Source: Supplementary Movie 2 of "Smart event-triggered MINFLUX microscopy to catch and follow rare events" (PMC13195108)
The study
The authors built software that monitors live cells by confocal imaging, detects chosen events automatically, and then runs MINFLUX (single-molecule tracking with nanometre precision) in small regions at those sites. They use it to study membrane molecules at several kinds of cellular site.

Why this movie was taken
It is an example of the caveolae experiments, in live PtK2 cells at room temperature. Grey is the confocal signal of Caveolin1-EGFP, a caveolae protein; its bright peaks trigger tracking. Coloured points and lines are MINFLUX localizations of the lipid analog DPPE labelled with STAR RED, a dye; colours most likely separate individual tracks. It is a single panel whose zoom changes: the scale bar reads 5 in the first frame and 2 in the last (presumably µm). Each region is typically 1–2 µm wide and tracked for about 60 s. Regions were recorded one after another, but in multi-region movies all are replayed from t = 0. Localizations appear in real time; the clock is printed in seconds and reads +0.00 s in both the first and last frames supplied.

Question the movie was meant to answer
Where and how do single DPPE lipid molecules move in the membrane at and around Caveolin1 spots?

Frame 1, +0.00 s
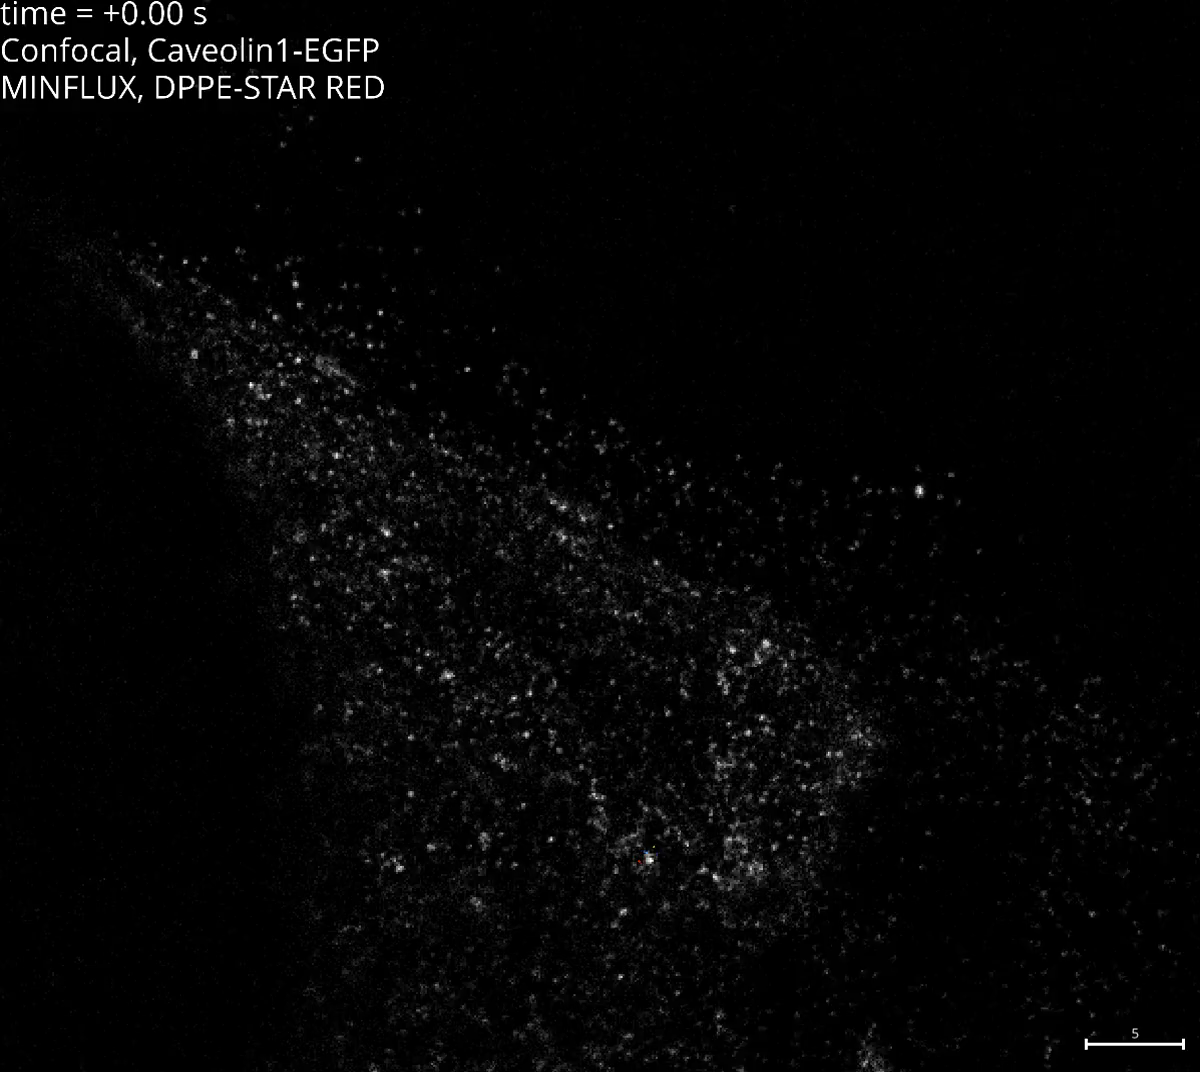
Caveolae are flask-shaped pits of the plasma membrane, about 50–100 nm across, built from caveolin-1 oligomers, cavin coat proteins and cholesterol-rich membrane. In other work they buffer membrane tension by flattening and take part in lipid handling, and most stay nearly fixed in place while surrounding lipids diffuse past. DPPE is a saturated two-chain lipid, and its labelled analog probably sits mainly in the outer leaflet. Its path can therefore test whether Caveolin1 sites let lipids pass freely, slow them, trap them or exclude them.

Here the PtK2 cell carries hundreds of discrete Caveolin1-EGFP puncta across its tapering body, denser in some patches, over a fainter haze that probably comes from unresolved or out-of-focus caveolin. Sparser puncta continue beyond the dense border, probably in a thin lamella or a neighbouring cell. Each punctum is blurred by diffraction, so it could be one caveola, a cluster, or a caveolin-bearing vesicle just beneath the membrane.

Tracking has barely begun: DPPE localizations from less than a second already spread over nearly a micrometre around one bright Caveolin1 punctum, presumably the site that triggered it. They place lipid molecules close to that site, but at this magnification it cannot be seen whether each one is moving freely or held there.

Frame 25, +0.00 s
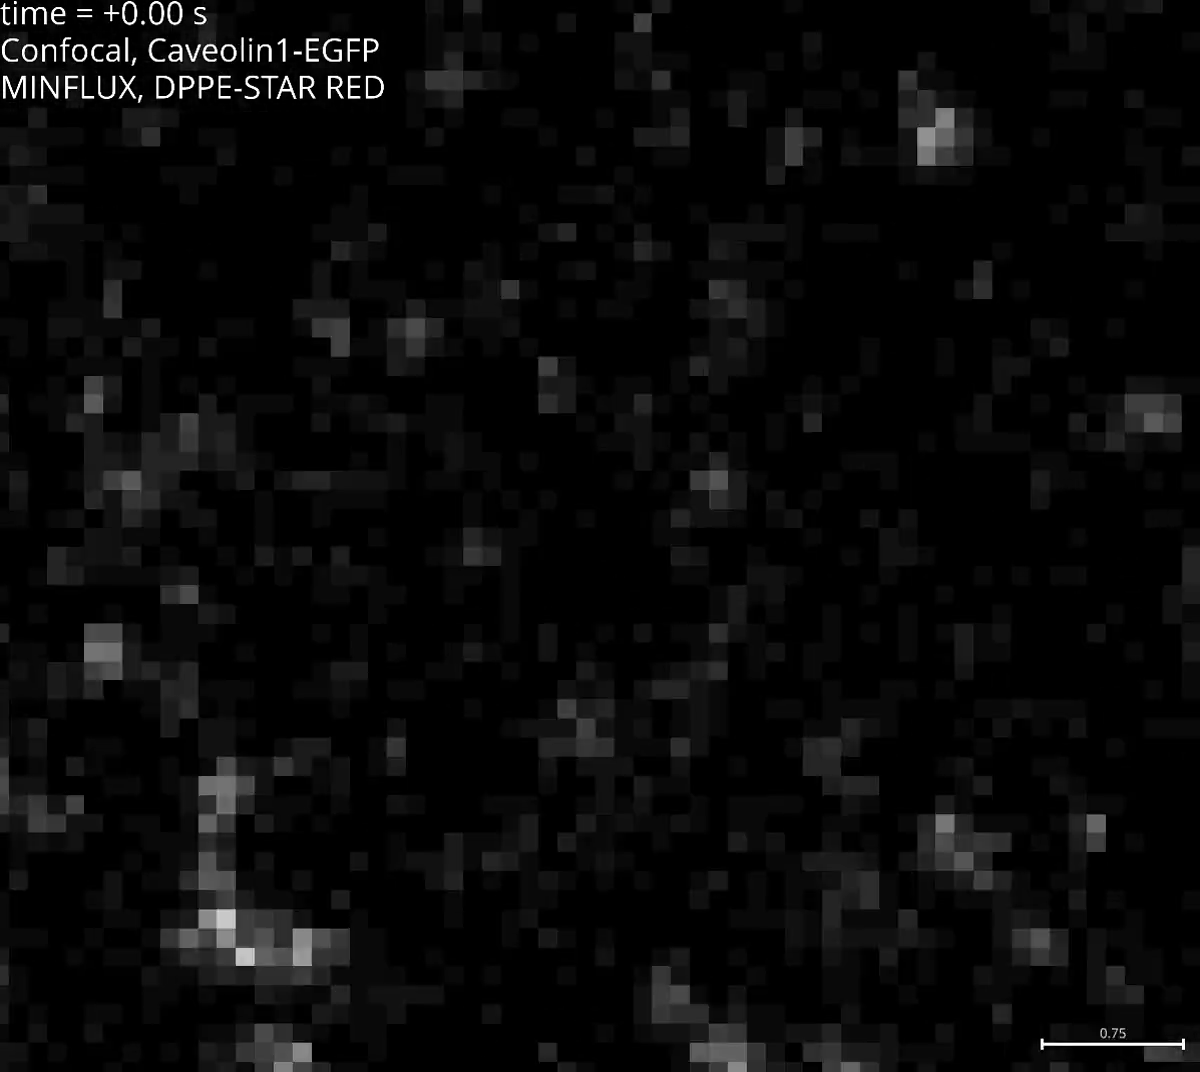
No time passes here: the clock stays at zero and the same confocal snapshot is enlarged, so neither caveolin nor lipid can be said to have moved. What the closer look adds is how this PtK2 cell arranges its caveolin. Most Caveolin1-EGFP puncta are only about 0.2–0.3 µm wide, roughly the blur of the confocal itself, so each could hold a single caveola or a few packed together.

One brighter, bent group has arms of nearly 1 µm, too long for one caveola. It is probably a row or cluster of several; in other cells caveolae often line up along actin stress fibres, though actin is not labelled here. Between the puncta lie dim stretches, probably membrane with few caveolae, where DPPE could diffuse without meeting one.

No DPPE localizations fall within this patch, because the tracked site lies outside it. Their absence is therefore not evidence that lipid avoids these caveolae.

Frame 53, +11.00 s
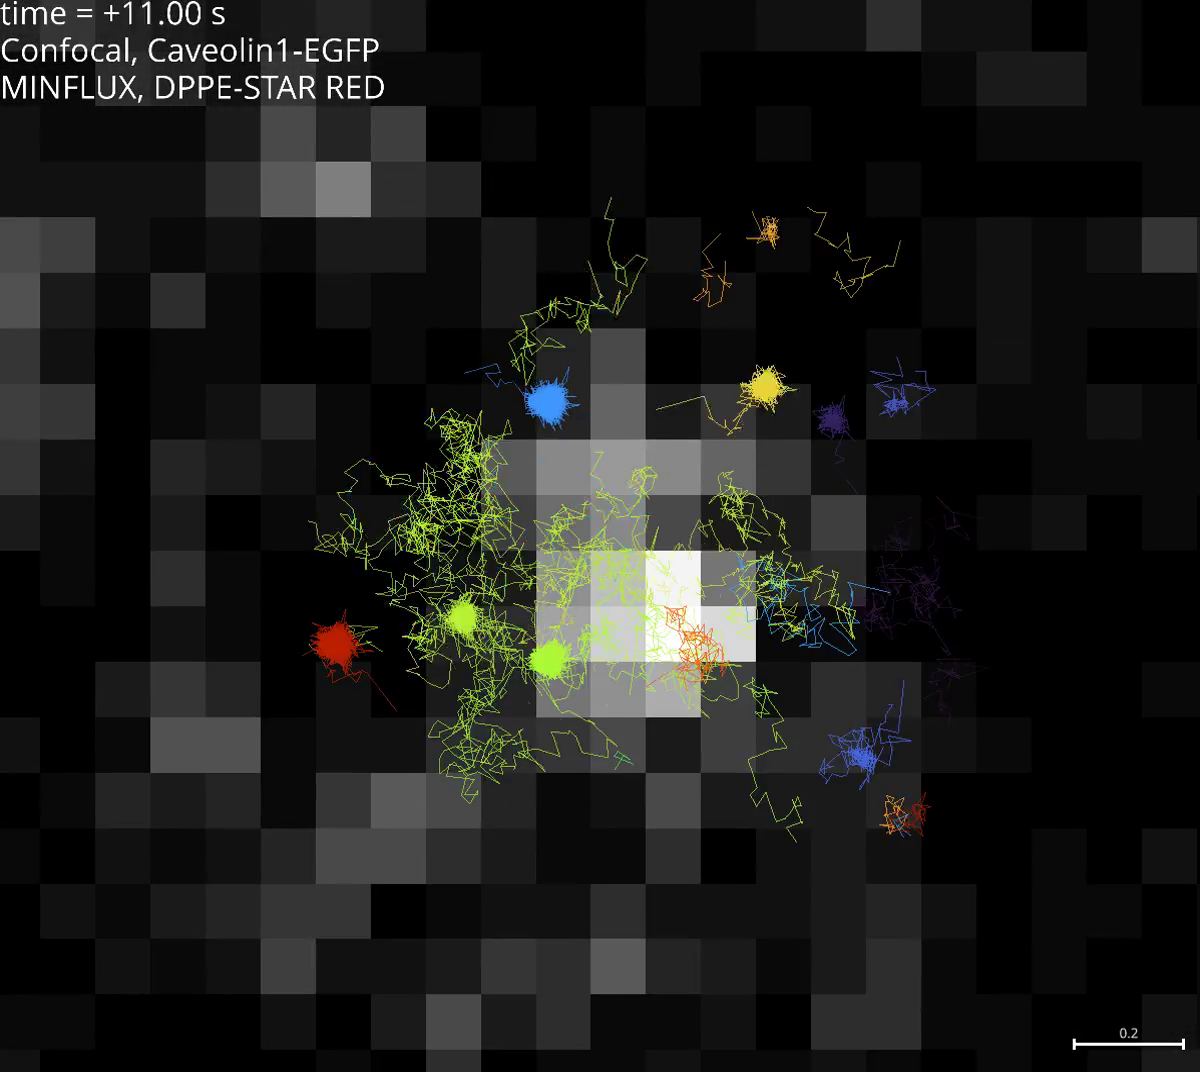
DPPE molecules around this Caveolin1 site show two kinds of motion over 11 s: wandering and near-arrest. The first tracks are mostly compact knots under 0.1 µm wide, some with a short tail, as if a molecule moved freely just before or after being held. By 3 s a meandering path, from one lipid or several with similarly coloured tracks, joins one knot to a second at the caveolin edge and already crosses the brightest Caveolin1 pixels, so this site does not exclude DPPE. By 11 s such paths span most of a micrometre around and over the patch.

The tightest knots lie around the caveolin peak, roughly 0.25–0.6 µm away, while by 5 s one track stays loosely within about 0.15 µm over the peak itself. Caveolae here therefore need not be the main traps: clathrin pits, cytoskeleton-anchored proteins or probe stuck to the glass could hold lipid too. Dim caveolae, or ones that moved since the confocal snapshot, also remain possible. The Caveolin1 patch, about 0.4–0.5 µm across, probably contains several caveolae.

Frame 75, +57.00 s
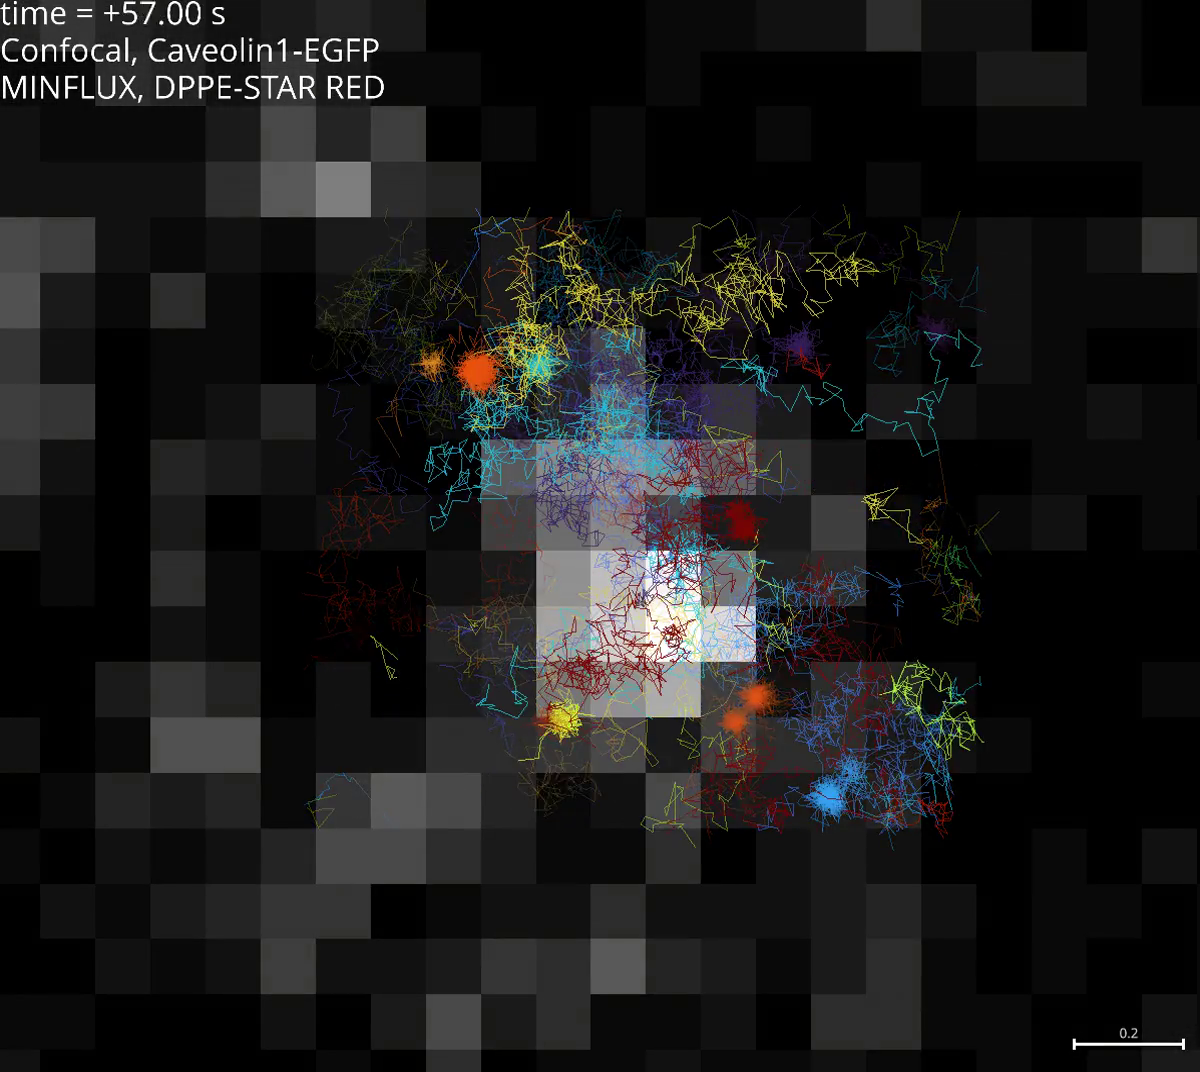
DPPE lipids keep moving through the Caveolin1 patch, while brief holding sites appear and recur around it. By 57 s, long paths have crossed the patch, including one running from its far edge through the brightest caveolin to the opposite side. Caveolin-rich membrane is therefore accessible from several directions. Coils on the peak hint at short slowing, perhaps from lipid exploring a curved pit seen in projection, but they are looser than the knots.

New knots lie closer to the peak than before, about 0.2 µm away, including a joined pair some 60 nm apart that suggests a hop between neighbouring traps. One spot at the patch edge holds lipid by 30 s and again by 57 s, within a few tens of nanometres. The later track has a wandering tail, favouring a fixed trap that captures mobile lipid over dye stuck to glass. Clathrin pits, anchored proteins or dim caveolae remain candidates. Older tracks fade in the display, so a vanished knot does not show release.

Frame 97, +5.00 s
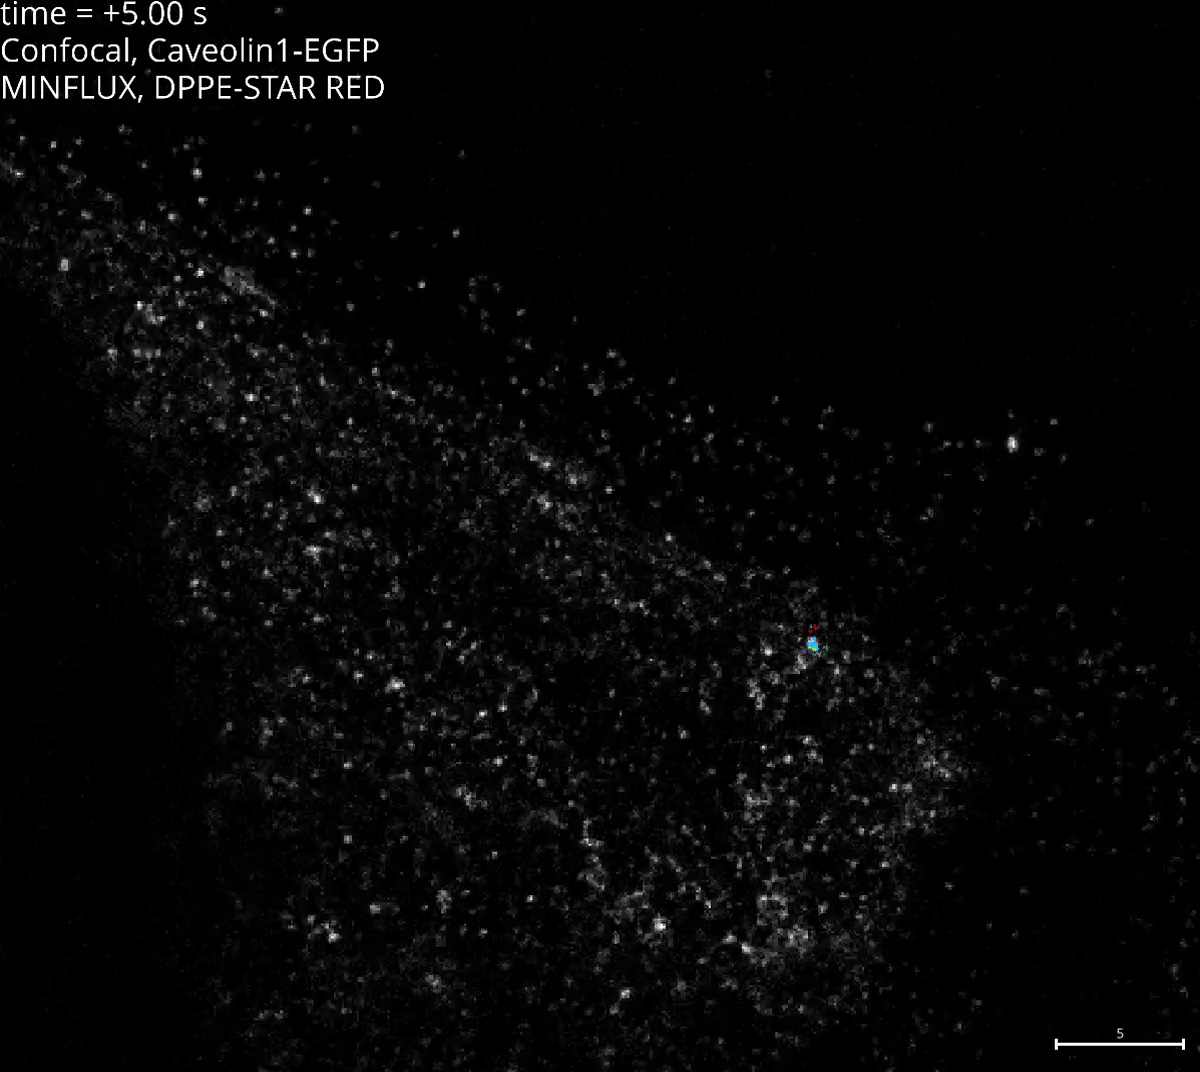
DPPE lipids show no clear new behaviour as the first site's recording ends: between 57 and 60 s no obvious new path or trap joins those around the Caveolin1 patch, and the joined pair of knots only fades in the display. Its tracks then vanish by display as the view widens, not by lipid leaving or being released. The cloud of tracks that appears while the clock runs backward belongs to a different Caveolin1 site about 12 µm away, and it shrinks towards 5 s only because that recording is being rewound.

The wider view puts the measurements in their cellular setting. The first site lies toward the far, crowded end of the caveolin-dense cell body, whereas the newly shown tracks, about 1.2 µm across, lie near the border where puncta give way to a sparser zone. Together they sample only two of hundreds of Caveolin1-EGFP sites. Membrane tension and the actin cortex often differ near cell margins, so the two need not agree. Deciding whether caveolin itself slows DPPE would need many puncta and caveolin-poor membrane for comparison. The unchanged confocal snapshot cannot show whether the caveolae stayed still.

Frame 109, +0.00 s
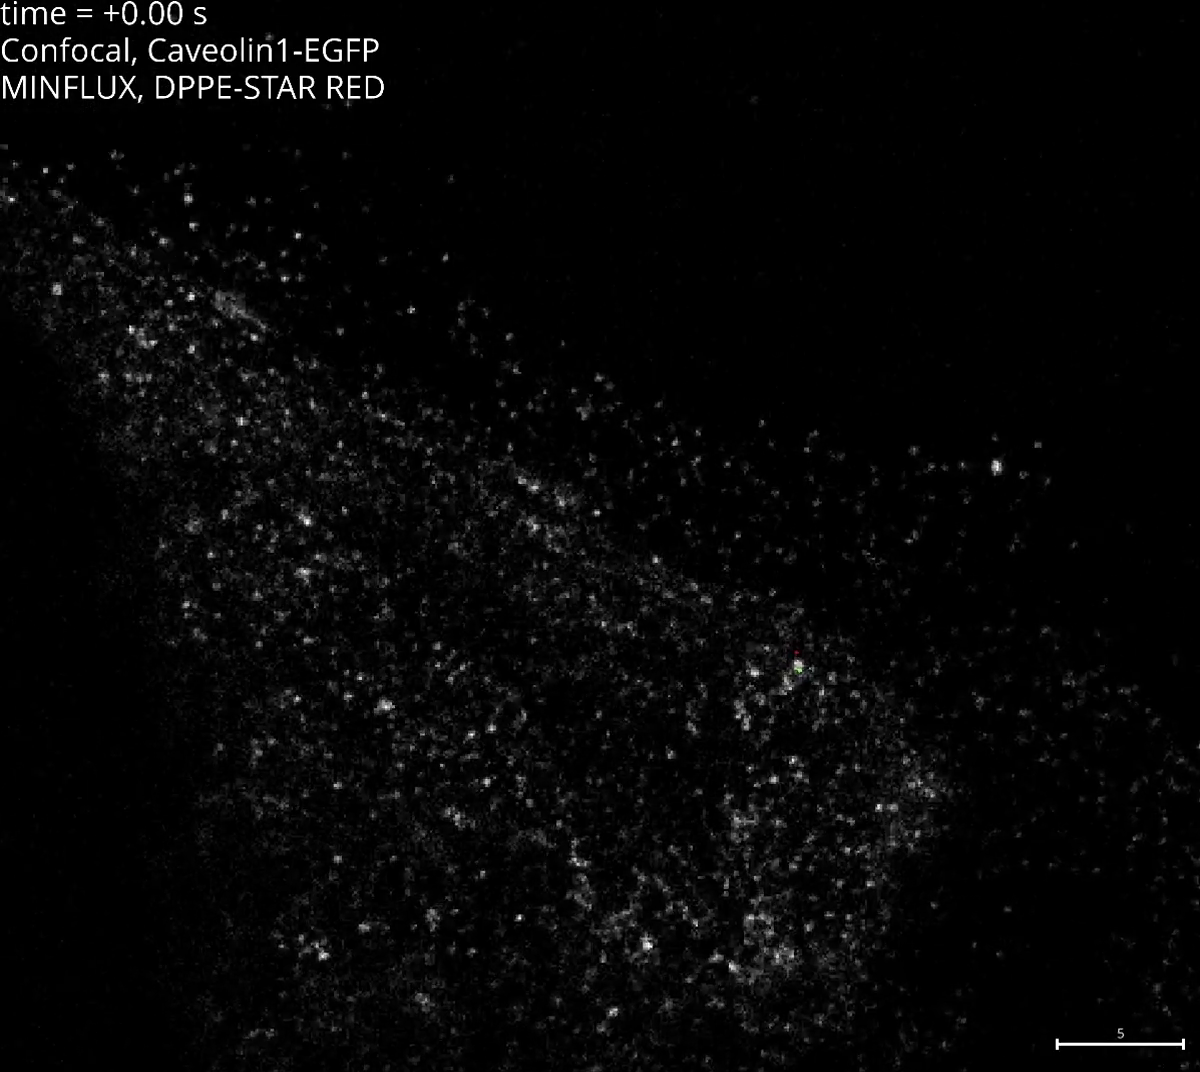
Neither DPPE nor caveolin shows any new behaviour here. The display finishes rewinding the second site's recording to its start and then stays at zero, so the loss of tracks around this Caveolin1 site is a return to its opening localizations, not lipids leaving, being released or bleaching. The few DPPE positions that remain lie beside a bright punctum near the border of the caveolin-dense cell body, about 12 µm from the first site.

The Caveolin1-EGFP puncta keep the same arrangement as the view widens and narrows, because this is one confocal snapshot. Their constancy cannot be taken as evidence that caveolae are anchored, although in other work most are. At its widest, the view shows how local each measurement is: the caveolin-rich part of this PtK2 cell spans tens of micrometres, while DPPE is followed across about one. The crossings and brief arrests seen at the first site show what lipids can do near one Caveolin1 site, not how often caveolae slow them across the cell.

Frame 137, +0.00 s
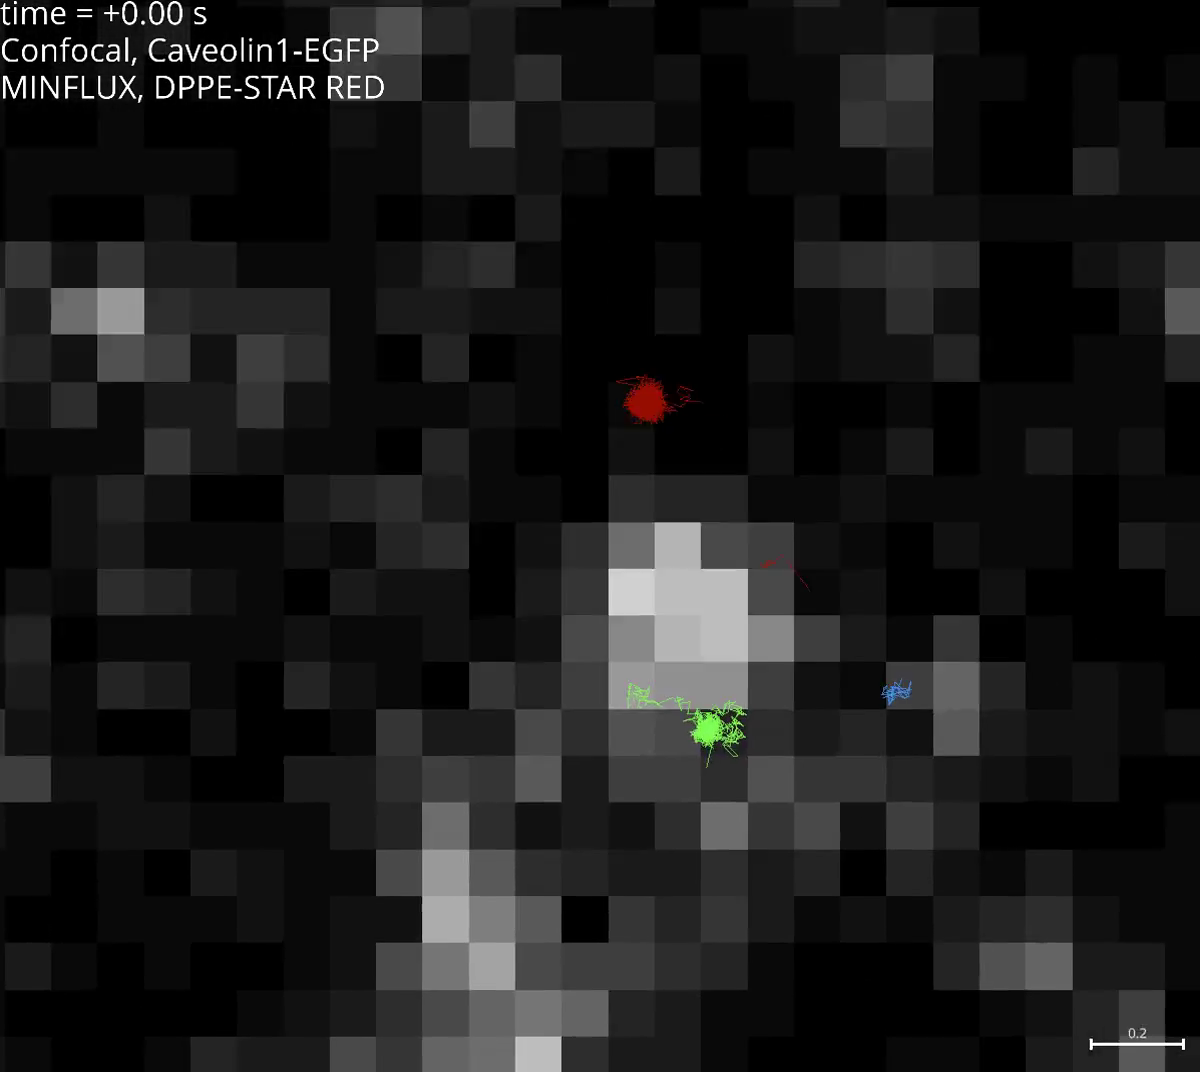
DPPE lipids show at least two surroundings for arrest in the second site's opening tracks, although the clock stays at zero and the closer view only enlarges them. One lipid forms a dense, round knot about 0.09 µm wide, roughly 0.4 µm from the centre of the Caveolin1 patch, over membrane with almost no caveolin signal. That weakens a dim caveola as its trap and leaves a clathrin pit, an anchored protein or sticking to the glass. Its short side excursions hint at some mobility.

Another lipid combines a knot at the patch's edge with loose loops and a path reaching about 0.15–0.2 µm along that edge, as expected if a mobile lipid is briefly held. The drawn path does not reveal which phase came first. Part of each knot's width is probably localization error.

